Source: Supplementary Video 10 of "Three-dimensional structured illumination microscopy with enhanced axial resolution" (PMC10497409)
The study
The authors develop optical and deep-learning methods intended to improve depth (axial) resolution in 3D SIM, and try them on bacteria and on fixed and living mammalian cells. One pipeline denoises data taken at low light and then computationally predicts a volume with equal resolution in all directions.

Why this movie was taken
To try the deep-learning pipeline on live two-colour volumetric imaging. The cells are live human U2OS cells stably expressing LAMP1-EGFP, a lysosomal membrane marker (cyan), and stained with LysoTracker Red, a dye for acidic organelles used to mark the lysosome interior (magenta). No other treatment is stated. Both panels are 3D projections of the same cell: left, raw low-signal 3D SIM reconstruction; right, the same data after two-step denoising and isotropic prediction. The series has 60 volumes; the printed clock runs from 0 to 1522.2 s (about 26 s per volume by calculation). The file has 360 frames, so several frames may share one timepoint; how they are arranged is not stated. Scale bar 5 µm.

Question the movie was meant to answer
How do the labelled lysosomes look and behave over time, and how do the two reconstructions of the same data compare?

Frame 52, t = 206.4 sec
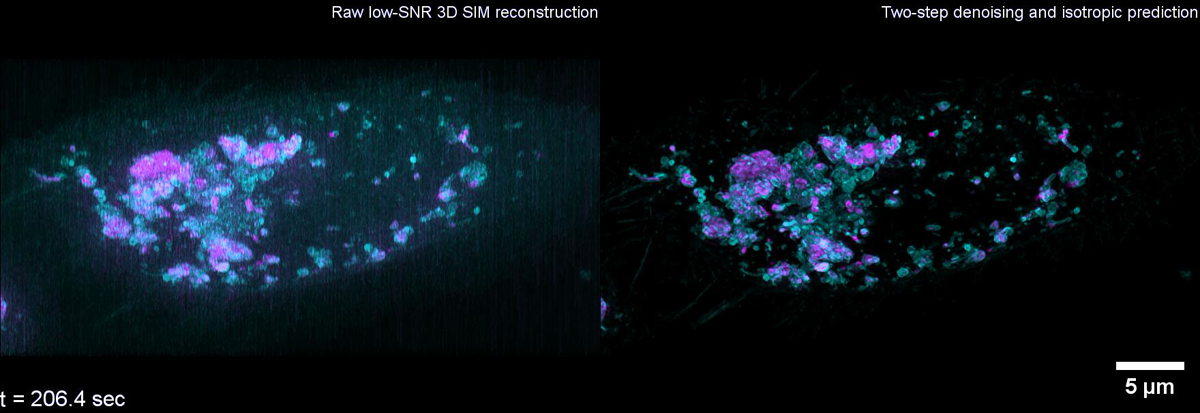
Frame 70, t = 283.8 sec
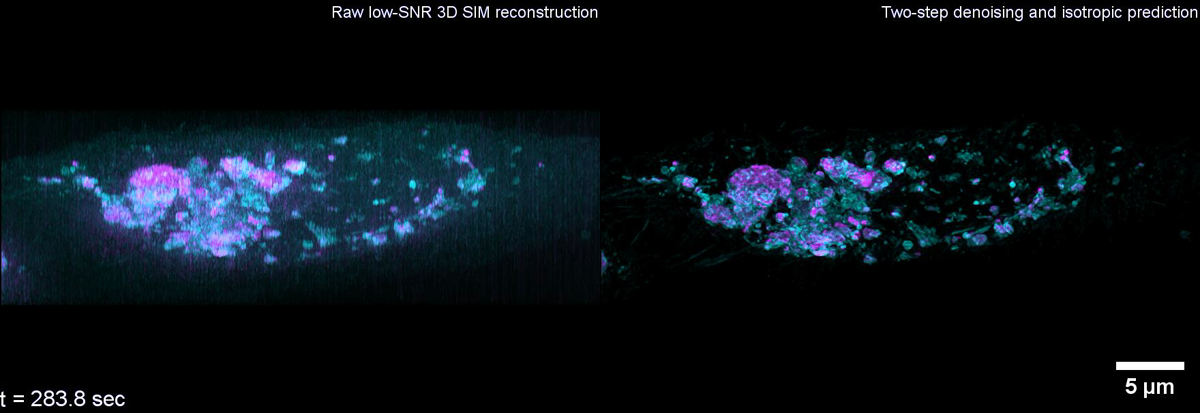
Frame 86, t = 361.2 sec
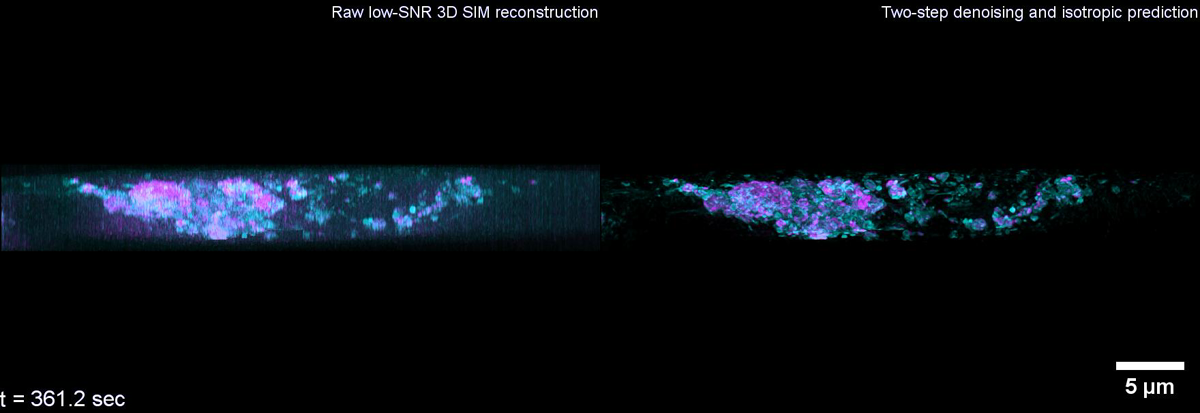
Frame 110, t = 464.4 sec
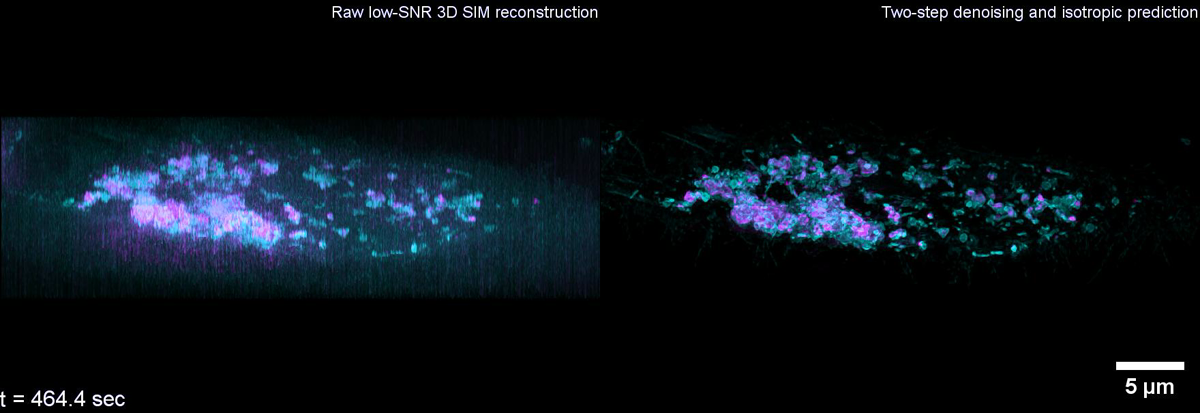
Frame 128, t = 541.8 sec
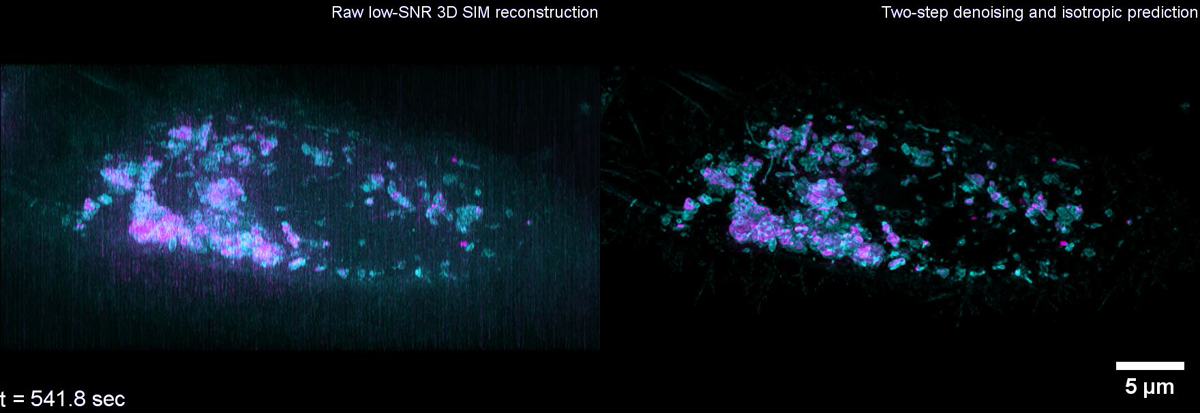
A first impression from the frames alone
Two tubules on one clump have opposite fates: the outward one lasts, the bridging one breaks and fragments. Frames: the outward strand is seen from about 206 s and recurs at its place to the end whenever the view allows. The bridging strand, distinct by about 490 s, loses one attachment between 671 and 722 s, then curls and is in fragments by about 850 s. The break is seen in both reconstructions. Inference: the tubules may differ in tension, motor or tether at the tip, or recruitment of scission machinery. The bridge is the best fission candidate in the movie, and its slow breakdown over about 130 s after detachment is itself unusual if the tube was only under tension.

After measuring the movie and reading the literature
One lysosome tubule separates from its clump
In one cell, a thin lysosome-membrane tubule attached to a lysosome clump came away over about a minute, at a spot where a similar unattached tubule had lain earlier, while a second tubule on the same clump lasted longer but had also parted from it by the end.

Lysosomes in this living U2OS cell gather in clumps that carry thin LAMP1 tubules. The first reader contrasted two tubules on the outermost clump: an outward one that lasts and a 'bridge' that breaks. This is one event on one clump in one cell.

Two needed tests are missing or came out weak. Whether the broken tubule existed beforehand cannot be tracked, because the turntable view is edge-on from about 258 to 413 s. A persistence test was mixed: the early tubule was found in 5 of 5 early volumes, but its late match appeared at one of three thresholds, and other free tubules rarely stayed in place for two minutes.

The separation itself is well supported. Using the six views per volume to estimate depth, I find the tubule joined to the clump from about 440-464 s to 671 s. A thin link then fades over 697-774 s in the network output and in the raw panel. The tubule's bulb and the vesicle at the clump edge lie at similar depth, so this is no overlap effect. The lower end then stays put, the upper end curls and draws in, and two pieces are clear only by 903-929 s in the prediction; raw shows a gap by 851 s.

Two parts of the story change. First, the 'bridge' is not shown to be one: its lower end lies about 1 µm short of the next cluster at 697-774 s. A free tubule of similar length lay at this site at 129-181 s, and a strand is already visible there in Fig. 5e. It may have joined the clump temporarily and let go, but growth from the clump followed by scission is almost as likely.

Second, the fates are not opposite. After the second edge-on interval there are two outward tubules. By 1471-1522 s the long one, with its vesicle, is off the clump while the other stays attached. With one example of each and no markers, differences in tension, motors or scission machinery are untested.

No other movie shows a demonstrated break. In a second cell (Video 11) one tubule's upper reach withdraws within a minute while its base persists; Video 12 shows one lasting over 1000 s.

The paper mentions tubular lysosomes and 'rapid dynamics', not this event; Fig. 5k follows another site. Tubules that retract or break off, and lysosomal kissing, are established, most closely in PMC5026700 and in fly muscle. What remains is a clearly resolved single example of a known kind, and a caution that apparent scission may be the end of a temporary contact.

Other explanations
1. The clump grew this tubule and it was cut off (ordinary scission), 0.38. For: thin beaded link, bulb at the freed end, later pieces; free tubules turn over fast, so the early one may have been replaced; different early depth of the upper part. Against: a similar tubule at the same spot with the same dyed lower tip before. Cannot be excluded.
2. Objects touching only in projection, 0.1. For: only projections are published. Against: near-equal Z at the junction, 645-722 s.
3. Network artefact, 0.03. Against: strand and gap are in raw panels. Neighbouring volumes were affine-registered and histogram-matched, which would not make a local gap. Beads on the link and the exact fragmentation time do depend on the prediction; the paper shows that mismatched training distorts structures (Supplementary Fig. 16 legend).
4. Opposite fates from different tension, motors or scission machinery, under 0.05. n = 1 each, no markers, and the outward tubule also parts from the clump by 1471 s.
5. Light or the PBS dye step driving tubulation: cannot be tested, no control.

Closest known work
Nearest opened: PMC5026700 (passages read). NRK cells: kissing and fusion of late endosomes and lysosomes, then tubules that often retract while some break off. Same: tubules lost by retraction or break; transient contact as a recognised event. Differs: lumen dyes and vesicle contacts, no tubule with a fixed far end followed in 3D.
PMC4574298 (passages read): fly-muscle tubular lysosomes extend, retract, divide and fuse, with stable tubules and dynamic ones that make or lose connections. Same: coexistence of both. Differs: tissue, extensive network.
PMC11188082 (passages read): JIP4 extends and RILPL1 retracts tubules of damaged lysosomes. Differs: those tubules lack lysosomal membrane markers and need damage/LRRK2.
Search results only, not opened: PMC6697732, PMC8186482, PMC11245118, PMC5412567.
Left as new: only a 3D account of one separation with a fixed far end and an earlier free tubule at the same site.

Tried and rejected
Fragments as unrelated passing vesicles: the lower end stays at one de-rotated site, so rejected for the main pieces. Leaving the volume or turning out of view: rejected, separation occurs near face-on (156-186°). The bright round vesicle as a fragment: rejected, its Y and Z hardly change (Y 83-91, Z -7 to -12 px, 619-929 s) while the clump draws away. Outward-tip tracking at 645-851 s landed on dark pixels at three of four volumes (values 0-30), so no length curve is given. Some early strand-end points were dark too (10-36), so the early site rests on 129-181 s. The 439 s parallax fit was unusable. Automatic detection of free tubules is weak even over one volume (2-3 of 5-11 matched early, 4-6 of 7-11 late), so its non-matches count little. The statistical case for one persisting tubule, stated more strongly in my first draft, is withdrawn.

